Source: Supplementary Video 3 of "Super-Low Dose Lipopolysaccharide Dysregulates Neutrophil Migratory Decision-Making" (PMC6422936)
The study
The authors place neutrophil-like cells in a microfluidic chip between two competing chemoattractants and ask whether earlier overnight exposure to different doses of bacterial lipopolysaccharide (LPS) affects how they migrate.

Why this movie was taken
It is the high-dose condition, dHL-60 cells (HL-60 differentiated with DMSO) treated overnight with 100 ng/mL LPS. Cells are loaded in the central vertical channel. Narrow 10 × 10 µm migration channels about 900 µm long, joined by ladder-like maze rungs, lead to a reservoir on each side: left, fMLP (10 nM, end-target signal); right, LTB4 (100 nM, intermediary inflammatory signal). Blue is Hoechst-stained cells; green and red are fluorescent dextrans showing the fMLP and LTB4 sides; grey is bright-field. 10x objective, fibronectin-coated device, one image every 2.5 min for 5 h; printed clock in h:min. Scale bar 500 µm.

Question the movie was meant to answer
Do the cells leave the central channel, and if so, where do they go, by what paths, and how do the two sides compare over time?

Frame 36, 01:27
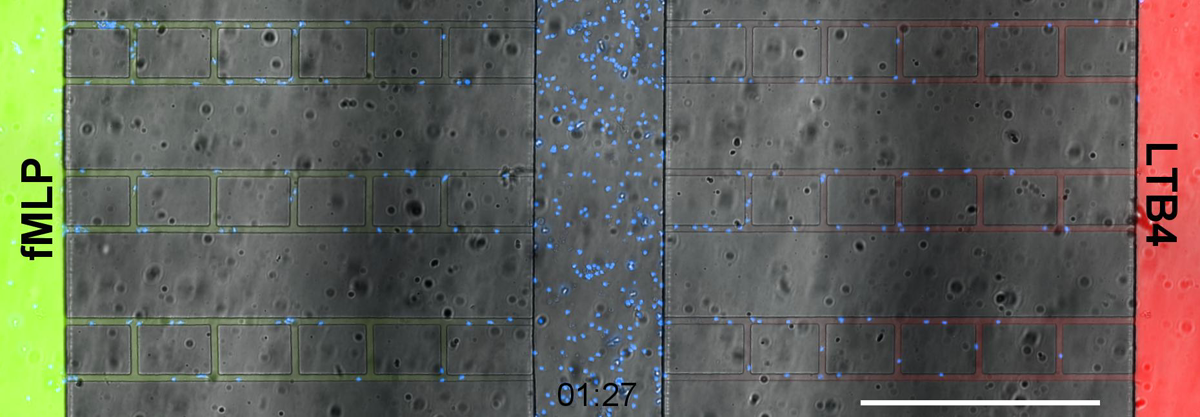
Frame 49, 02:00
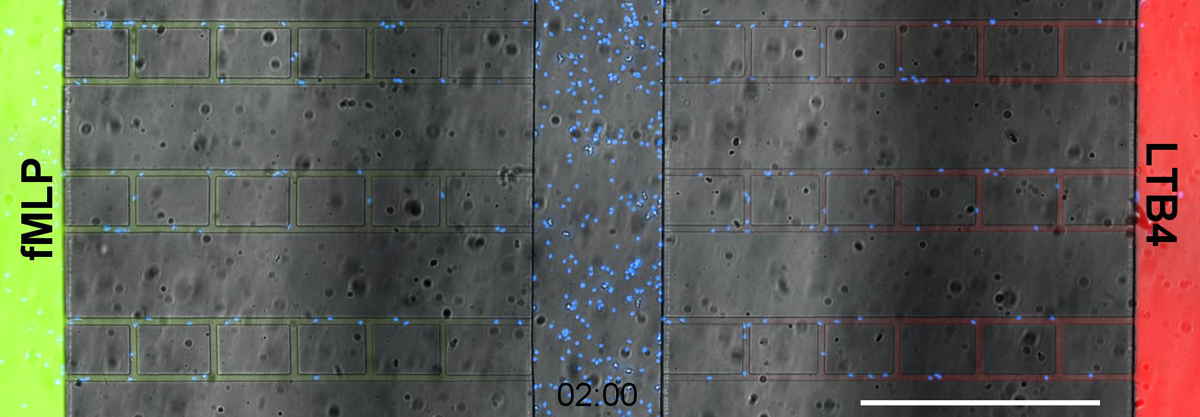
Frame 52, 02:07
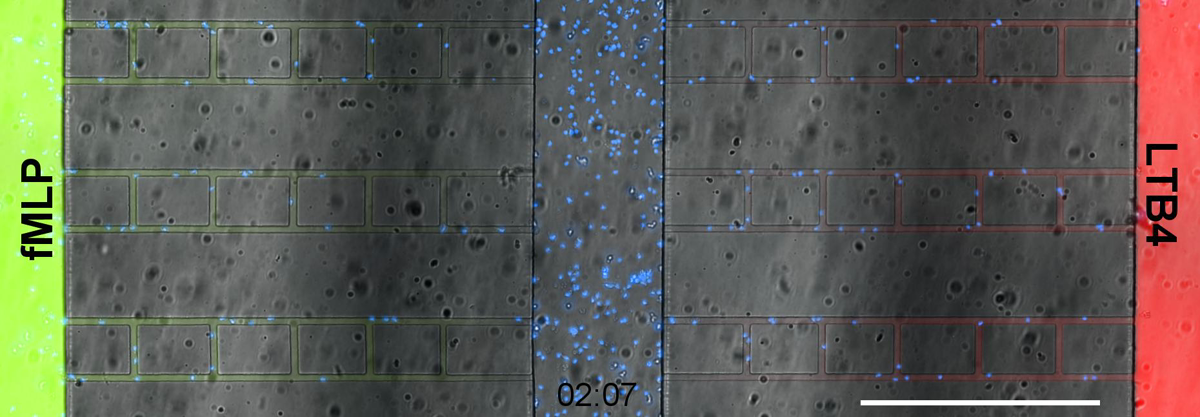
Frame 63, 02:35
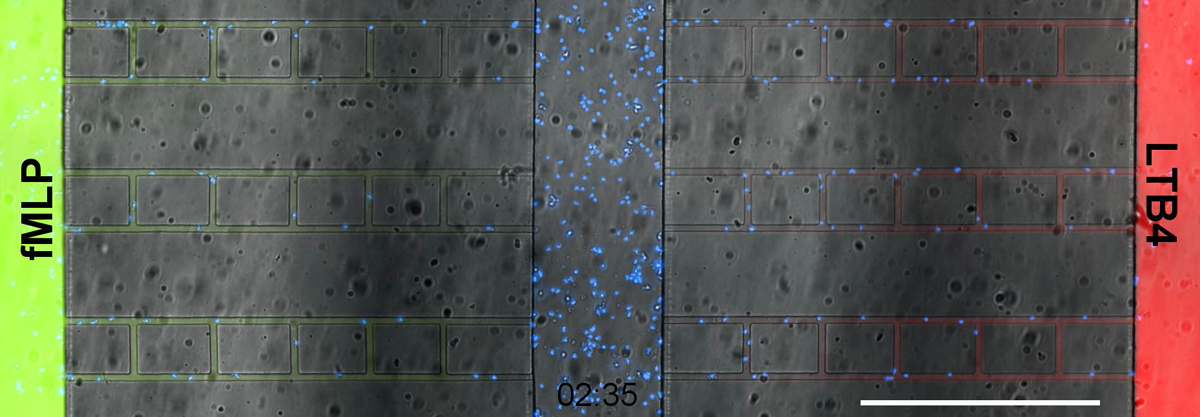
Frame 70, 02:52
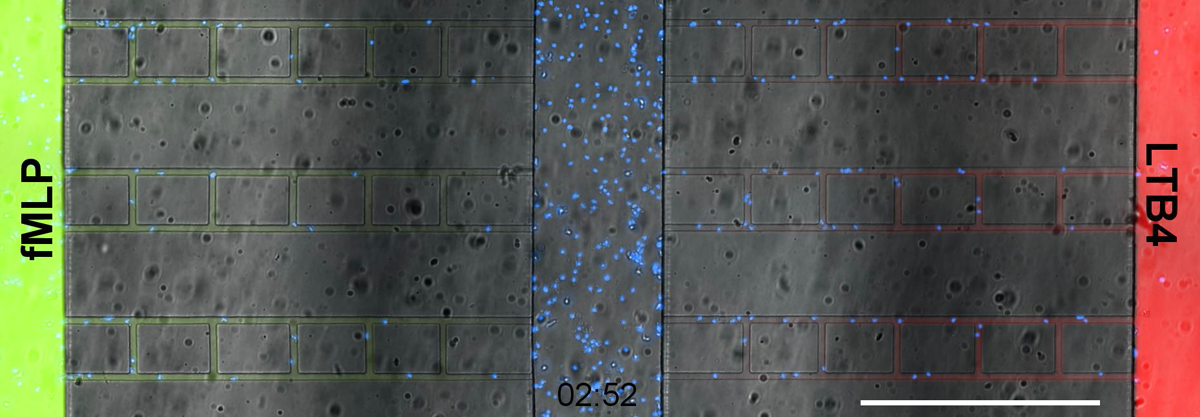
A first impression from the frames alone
Cells pack onto and persist along an LTB4-side wall with no channel opening. A patch present near 02:07 in the LTB4-side half of the central channel reaches the LTB4-side wall by about 03:00-03:05. Part of it is still there at 05:00. Other cells line the same wall above and below it, and the opposite wall in the close-up looks less crowded. A chemotactic cell should collect at a channel mouth, but this cluster sits roughly midway between two ladders. Possible causes are a transverse LTB4 gradient inside the central channel, LTB4 (a lipid) absorbed into the device polymer and released from the wall, a relay signal from the cells themselves, or LPS-induced adhesion that holds cells where they first hit the wall. The patch does not clearly grow, which argues against an amplifying swarm. The movie cannot separate the other causes.

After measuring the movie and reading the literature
Neutrophil-like cells clump and settle along one wall
A loose, shifting clump of neutrophil-like cells does come to rest against a blank stretch of the channel wall on the LTB4 side, but that wall was the more crowded one from the first frames, cells slow down late in all four movies examined, and a comparable shift of cells between walls occurs in the movie with no attractant, so the patch is not evidence that the cells sensed LTB4 there.

The test that would decide the cause, swapping the attractants, cannot be run, and the test that could be run came out against an LTB4 effect. Blank-wall segments shift toward the LTB4 side between the first and last hour in 13 of 19 cases with attractant and 4 of 7 without it.

What is seen is real but modest. In this one movie, one clump of roughly 7-12 cells comes to rest on a blank stretch of the LTB4-side wall, 90-105 um from the nearest openings. It first touches the wall near 02:17-02:22, splits, and one part moves back 25-35 px before rejoining near 03:00. It does not grow: 306 px in area at frame 52, 180-326 px later. By about 04:30 it is small and the largest wall group is another one, near an opening.

The bias of this wall is old. It held 1.5-1.8 times the cells of the opposite wall in the first three frames, and leads in 5 of 6 blank segments in both the first and last hour. More cells also lay in the right half early on. Without attractant, both walls collect cells, the left more. Cells slow in 4 of 4 movies, unstimulated ones included, and late ten-frame persistence here is similar on the two walls, 0.58 and 0.65. So neither LTB4 release from the wall nor LPS-specific adhesion is needed, and lack of growth argues against a swarm.

Some results go against my account. The right wall keeps gaining after the right-hand interior excess has gone. The unstimulated movie moves from 0.88 to 9.17, which loading does not explain, although its main group sits beside an opening and its left wall empties. With frames 1-3 as baseline that movie alone gives p 0.03, and the no-attractant movie falls slightly; with the first hour as baseline no movie gives p below 0.16, and the fold change is 1.3 here against 1.4 without attractant.

I infer, but have not tested, that crawling cells clump briefly, lodge along walls and stop as the population slows, with uneven loading giving the side (about 70%). A weak LTB4 drift is about 12%.

The paper does not report this: all six figures and both supplementary images were viewed, and none plots position within the loading channel. The nearest paper opened, PMC7804120, already shows dHL-60 aggregates that exchange cells, and arrest. What is left as new is only the place. Low interest.

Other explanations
1. Weak LTB4-directed drift across the loading channel (about 12%). FOR: late R>L in 15 of 19 blank segments in three attractant movies v 3 of 7 without. AGAINST: the early figure is already 12 of 19 v 1 of 7; shift toward R since frames 1-24 is 13 of 19 with attractant v 4 of 7 without; fold change 1.3 here and 1.6 in Video 2 v 1.4 in Video 7 (0.52 to 0.73); p 0.16-0.58 in every movie. Only with frames 1-3 as baseline does Video 1 reach p 0.03 (6 of 6), untreated for multiple comparisons, and Video 7 falls (0.83 to 0.73). The mouth strips shift to R also in Video 7 (168/85 to 200/212 L/R). The main Video 1 group is 16 px from a mouth.
2. fMLP-side depletion: left cells exit by left mouths (about 10%). FOR: Video 1 L wall 204 to 49 px. AGAINST: L wall here 287 to 291.
3. LTB4 taken up by PDMS and released (about 2%). FOR: PDMS takes up small molecules (abstracts). AGAINST: about 900 um from the reservoir, excess in two of six segments (y 91-160, 240-308), while the two lowest read 33 and 6 on R v 54 and 33 on L at frames 73-96. Untested.
4. Self-amplifying swarm (about 3%). AGAINST: no growth. Untested chemically.
5. LPS-induced adhesion as sole cause (about 3%). AGAINST: unstimulated Video 1 slows and holds as much or more.
Drift or tilt of the image: walls move at most 2-3 px and are corrected.

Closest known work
NEAREST OPENED: PMC7804120 (passages read): DMSO-differentiated HL-60 cells aggregate on zymosan clusters, move in and out of the aggregate, and show arrest in chemoattractant gradients (18.5% of cells in fMLP). Same: dHL-60 aggregates that exchange cells; arrest. Differs: particle target, no blank wall.
PMC4965216 (passages read): neutrophils self-associate (homotypic aggregation), which impairs transmigration. Same: clumps without a target. Differs: antibody-induced, blood neutrophils, no wall.
Not opened (abstracts): PMC4262208, amoeboid cells keep contact with channel side walls; PMC11222286, self-propelled particles accumulate at boundaries. Not opened (abstracts): PMC9148048, PMC5240851, small-molecule uptake by PDMS.
LEFT AS NEW: only the place, a transient clump resting on a blank wall of this chip's loading channel; one event. Six searches of titles and abstracts found no report of a side-biased blank wall, which is weak evidence of absence.

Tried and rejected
Nuclear peaks as main measure: missed the visible clump at frame 54 (failed positive control), replaced by blue area; the cluster-size table of a check is discarded with it. Block bootstrap of peak R/L (1.6-2.1 for frames 1-60, 1.4-1.6 for 61-121): frames are not independent and devices not replicated. My first reading, that R/L rises only with attractant, was rejected: it rested on frames 1-3 as baseline; from frames 4-24 or 1-24 Video 7 rises too. Patch alone causing the bias: rejected, since R/L without that segment is still 1.15-1.63 by peaks. Drift or tilt: rejected.

